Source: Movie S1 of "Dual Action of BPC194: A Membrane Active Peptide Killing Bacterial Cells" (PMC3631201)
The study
The authors examine how a synthetic cyclic peptide, BPC194, and its linear analog of identical sequence, BPC193, act on Escherichia coli cells and on model lipid membranes, using light microscopy, cryo-electron microscopy, fluorescence assays and molecular dynamics simulations.

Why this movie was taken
It is the no-peptide control for companion movies in which cells are exposed to 12.5 µM of either peptide. E. coli K-12 strain MC1061 from a liquid LB culture was mixed 1:1 with buffer, placed on a pad of 1.5% agarose in LB and covered with a coverslip. Single panel, differential interference contrast (DIC) transmitted light, 63× objective; there is no fluorescent marker, so grey levels show relief-like contrast only. The file has 14 frames; the printed clock runs from 60 min to 283 min, about 17 min apart on average if evenly spaced. Scale bar 10 µm.

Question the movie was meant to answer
Without peptide, what happens to the number, shape and arrangement of the cells over about four hours of imaging?

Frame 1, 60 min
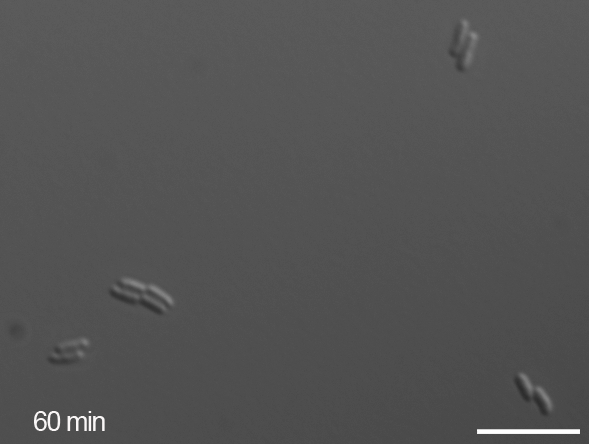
These E. coli are Gram-negative rods whose envelope consists of an outer membrane, a thin peptidoglycan wall and an inner membrane that holds the ion gradients and turgor. From other work, growing rods insert new wall along their sides, guided by MreB, so they lengthen at nearly constant width. An FtsZ ring then directs a septum at midcell, and two daughters result. Under a coverslip on LB agarose, the daughters have food but little room to move, so lineages stay together as microcolonies. Membrane-active peptides such as BPC194 are expected to attack this envelope; without peptide, the movie tests whether mounting and imaging alone let the cells grow and divide.

At 60 min the cells look intact: about ten smooth rods, roughly 3-4 µm long, have the clear relief expected of dense, retained cytoplasm. They sit in four separate clusters, one of four cells and three of two, which are probably sister families from recent divisions, though those divisions precede the movie. The pair still joined end to end has the shortest rods, just over 3 µm, so it has probably just divided. The side-by-side pairs have rods near 4 µm, probably further into their cell cycle, and suggest sisters that slid past each other, as most E. coli daughters do on LB agar (PMC2818839). The four-cell family, two end-to-end files abreast, fits two rounds of division. One frame cannot show growth rate or prove viability.

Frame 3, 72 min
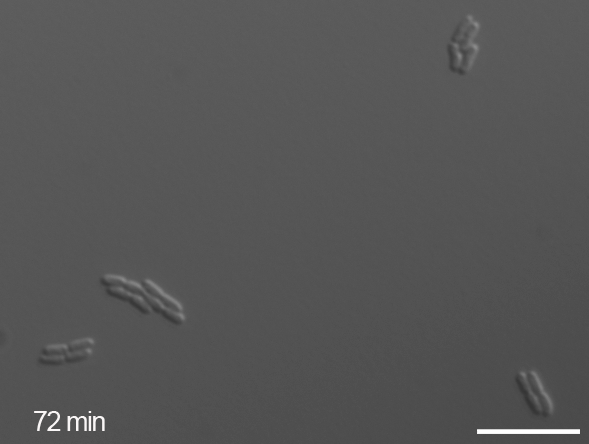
The E. coli are growing and dividing quickly, so mounting and imaging have not stopped wall synthesis or septation. The formerly end-to-end pair shows elongation best: its cells go from about 3 to 4.5 µm at nearly constant width, while the four-cell family spreads from roughly 6.5 to 9 µm. If exponential, this implies a doubling time of about 20-25 min, typical of rich medium.

The isolated upper pair is already notched at midcell by 64 min and reads as four cells by 72 min; the lower-left pair follows. Most cells in the four-cell family now have midcell constrictions, so the total is at least 14, though DIC cannot show which septa have sealed. Neighbours divide nearly together, probably because sisters inherit similar sizes and cycle stages.

The end-to-end pair slides past itself until its cells lie abreast, supporting the earlier guess about side-by-side sisters. Elongation against agarose friction probably makes the junction buckle, while side contact holds the family together.

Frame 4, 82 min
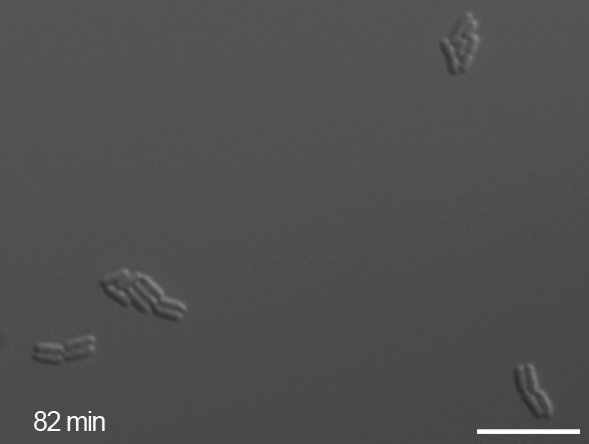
The E. coli are completing the septations begun earlier and reorganising as new cell ends come free. The four-cell family now reads as about eight short rods, and both rods of the lower-right pair have constricted and bent sharply at midcell, making it effectively four cells. The total is about 20, although crowding makes the upper family hard to count.

The largest family keeps nearly the same overall length but broadens, because its daughters pivot at the new division sites and fold out of file. A freshly cut septum is probably a weak hinge that buckles when growth is resisted by agarose friction and neighbours. Softer relief where its cells crowd may mean slight tilting or overlap.

The lower-left foursome shows no new divisions; its newborn rods lengthen by roughly 15%, consistent with their need to regrow before the next septum. Together with the largest family it covers about a fifth more area than at 72 min, a doubling pace near 40 min, slower than in the first 12 min. Windows this short, and bends that shorten projected lengths, make either pace rough. No cell visibly lyses or loses relief.

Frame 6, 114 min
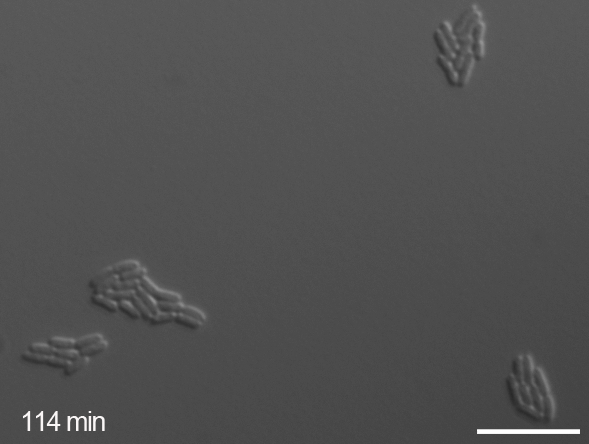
The E. coli have gone through another full cycle: growth first, then a nearly synchronous round of septation. At 92 min the rods in the lower-left foursome had only lengthened, by roughly 15%, with no clear new cuts. By 114 min this family and the lower-right one each read as about eight shorter rods, and the largest as roughly 15. The total is now near 40, about double that at 82 min, though crowding blurs the count. The frames bracket two successive divisions in the lower-left family only to 20-50 min apart. The area it and the largest family cover has tripled since 60 min, a doubling about every 35 min. Cell number has quadrupled in the same time, probably because several rods were already close to dividing at the start.

Each family is changing from a file into a patch. In the lower-right family, the two pairs hinged further apart at their old septum, then their daughters packed side by side into a compact oval. Elongation probably pushes cells past one another while side contact aligns them. One lower-left daughter has swung outward with softer relief, probably tilting out of focus rather than losing cytoplasm, since no cell visibly collapses.

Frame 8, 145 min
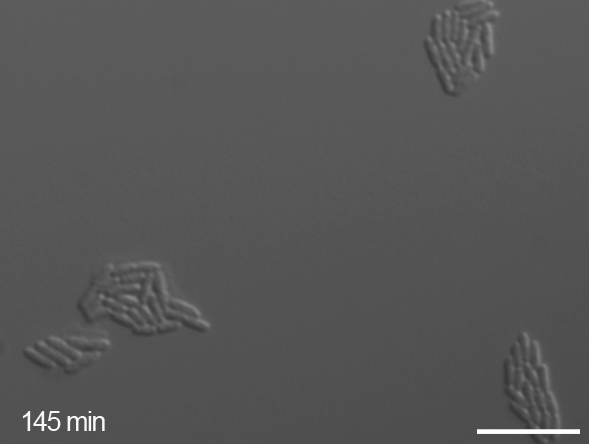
The E. coli keep dividing, but the families now differ in how they accommodate the new cells. The lower-right family stays a flat sheet: its eight or so rods become roughly 16 over 31 min, and the patch lengthens from about 7 to at least 11 µm, reaching the edge of view, while widening little. Apart from two rods splaying from its flank, its cells lie nearly parallel, so their growth adds up along one axis.

The lower-left and largest families almost stop spreading. Their combined area rises only about 5-15% from 114 to 140 min, although a 35 min doubling would have added about two thirds. Blurred cells and faint haloes appear at their edges by 140 min, so new cells are probably tilting or starting a second layer. In other work on E. coli under LB-agarose, a drop in area growth marked the second layer while colony growth continued (PMC4208374). A growth pause cannot be excluded, and hidden cells make a total count unreliable. Between 140 and 145 min the lower-left rods swing abruptly from a file into slanted, side-by-side ranks, as if growth stress had built up and then released by buckling.

At the largest family's edge, a few cells lose relief between 140 and 145 min. Tilting or overlap is likeliest; DIC alone cannot exclude local lysis, but neighbours stay crisp and rod-shaped.

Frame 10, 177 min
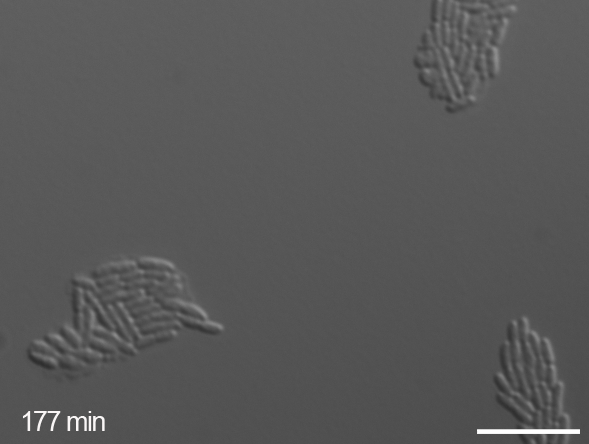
The E. coli are still growing and dividing, and two families have now grown into contact. By 165 min, rods at the largest family's edge bridge the gap to the lower-left family, whose slanted rods have split into two ranks of shorter cells. By 177 min the pair forms one continuous colony about 19 µm across. The edge that had lost relief at 145 min now holds crisp rods, which favours tilting or overlap over lysis there.

Within the merged colony, cells sort into blocks of parallel rods. The steep rods in the largest family's lower part give way to a stack lying nearly crosswise, meeting a slanted block at a sharp boundary. Growth pressure probably rotates cells while side contact aligns neighbours, so order stays local.

The lower-right family is no longer a narrow sheet: it widens and its outer rods splay. Short, rounded profiles along the upper family's flank are probably tilted cells. Both families extend out of view, so the total can no longer be counted.

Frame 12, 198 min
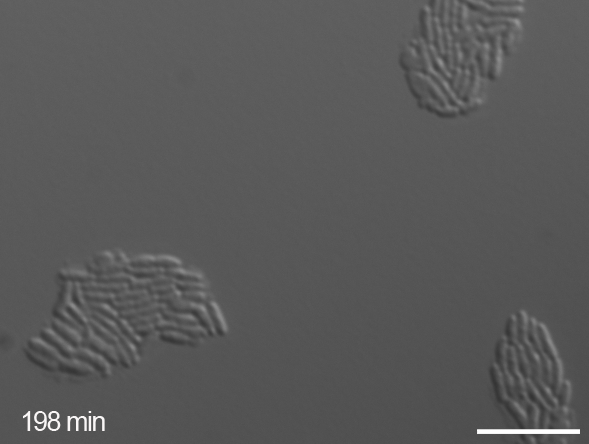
The E. coli are still growing, and the merged colony both spreads and fills in. Its span rises only from about 19 to 20 µm, yet its body thickens, so the area it covers grows by about a third in 21 min. The open wedge between steep rods closes as slanted cells pack in, and the protruding tail becomes part of a broader edge. The rod at the tail's tip parts from its neighbour by 187 min. By 198 min two steep rods lie side by side at that edge, probably former tail cells that pivoted at their freed poles, though their identity cannot be followed with certainty.

The lower-right family draws its splayed rods into a wider, tapered patch, so that splaying was temporary. In the upper family, elongated and partly curved rods now line the rim near its tip, but two smooth, low-relief profiles remain on the flank. Each is roughly 2 µm across, wider than a single rod, so tilted or overlapping cells are likely, while a swollen or damaged cell cannot be excluded. New blurred, rounded cells atop the merged colony are probably tilted or overlapping too; no clear lysis is visible.

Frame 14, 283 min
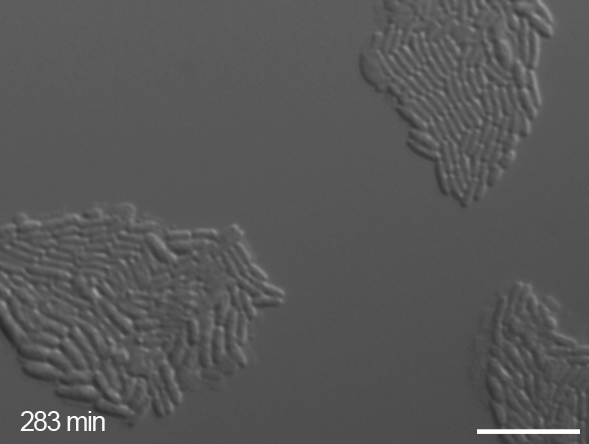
The E. coli have kept dividing for almost four hours without peptide, and roughly ten cells have become some 200-300 in view, with more hidden or beyond it. At 215 min steep rods begin to close the notch beneath the merged colony. By 283 min that notch is filled, and the colony has thickened from about 12 to 21 µm and runs out of view. Its visible area grows about 2.6-fold in 85 min, a doubling near 60 min. That is close to its pace since 165 min, so no new late slowing shows. It is a lower bound on growth, because cells are cut off and stacked.

The upper family has become a broad sheet of rods, mostly 3-4 µm long, in aligned files that taper to a tip. Many rim cells lie along the edge, an alignment also seen in E. coli monolayers under agarose (PMC6180060). Inside the merged colony, a crisp rod crosses its neighbours and fine texture blurs cell outlines, probably marking a second layer formed as crowding squeezes cells upward. The lower-right family now has blurred cells and haloes too.

The smooth bulge on the upper family's flank, already present and about 2 µm across at 215 min, is probably the same feature, now longer. Tilted cells are likeliest, though damage there cannot be excluded. Most cells remain intact rods, so mounting and imaging alone do not stop growth.

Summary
E. coli rods lengthen by adding envelope at nearly constant width, then cut themselves in two at midcell. Confined between agarose and glass, they turn growth into crowding. At 60 min about ten intact rods sat in four clusters, probably sister families. They reached roughly 20 cells by 82 min and 40 by 114 min, with relatives dividing nearly together; the area of the two left-hand families doubled about every 35 min. Files bent at new division sites, and daughters slid side by side into patches. Between 114 and 140 min those two families almost stopped spreading while blurred, overlapping cells and haloes appeared, probably because cells tilted or began a second layer; counts then became unreliable. By 177 min they had grown into one colony, in which blocks of parallel rods met at sharp boundaries. Gaps then filled, and by 283 min broad sheets held some 200-300 visible cells, with further cells hidden or out of view. Growth pressure and side contact probably produced this local order, but forces were not measured.

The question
Without peptide, cell number rises from about ten to some 200-300 in view, most cells remain smooth rods, and clusters become crowded colonies with locally aligned cells. The movie answers this clearly for growth and general shape. Counts are good from 60 to 82 min, approximate by 114 min and only a minimum at 283 min; arrangement is clearest at 145, 177 and 283 min. The answer is partial for exact number, late growth rate and individual fate, because cells stack and leave view. DIC cannot test membrane integrity or exclude rare lysis. Mounting and imaging alone therefore do not stop growth, but any peptide effect needs the companion movies.

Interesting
First, families of similar size packed differently. By 145 min the lower-right one was a mostly parallel sheet, while the lower-left one had hardly spread since 114 min and had abruptly swung into slanted ranks. Initial geometry or local adhesion to agarose may decide when files buckle or leave the plane. The difference is clear, the cause a guess; varying agarose stiffness and starting arrangement while tracking cells in z-stacks would test it.

Second, spreading slowed early rather than late. The left-hand families' area doubled every 35 min or so to 114 min, nearly stalled to 140 min, then doubled about every 55-60 min from 165 to 283 min. In other work on E. coli under LB-agarose, such a drop marked second-layer formation while growth continued (PMC4208374), so hidden layers are a likelier cause than late starvation. At 283 min some rim rods are wider (about 1.2-1.4 µm between neighbours) than interior ones (about 0.85 µm), though not clearly longer; compression, nutrients or tilt could contribute. Confidence is moderate for the slowing, low for its cause; membrane-dye z-stacks and a growth reporter would help.

Third, a smooth rounded bulge interrupts the upper family's flank. Similar profiles wider than one rod sit there from 187 min, and the bulge is larger at 283 min, so it is not a brief focus effect. It is probably tilted or stacked cells, but a wall-deficient or damaged cell is possible. Confidence is low, because the last gap is 68 min; z-stacks with membrane dye and propidium iodide would distinguish these.

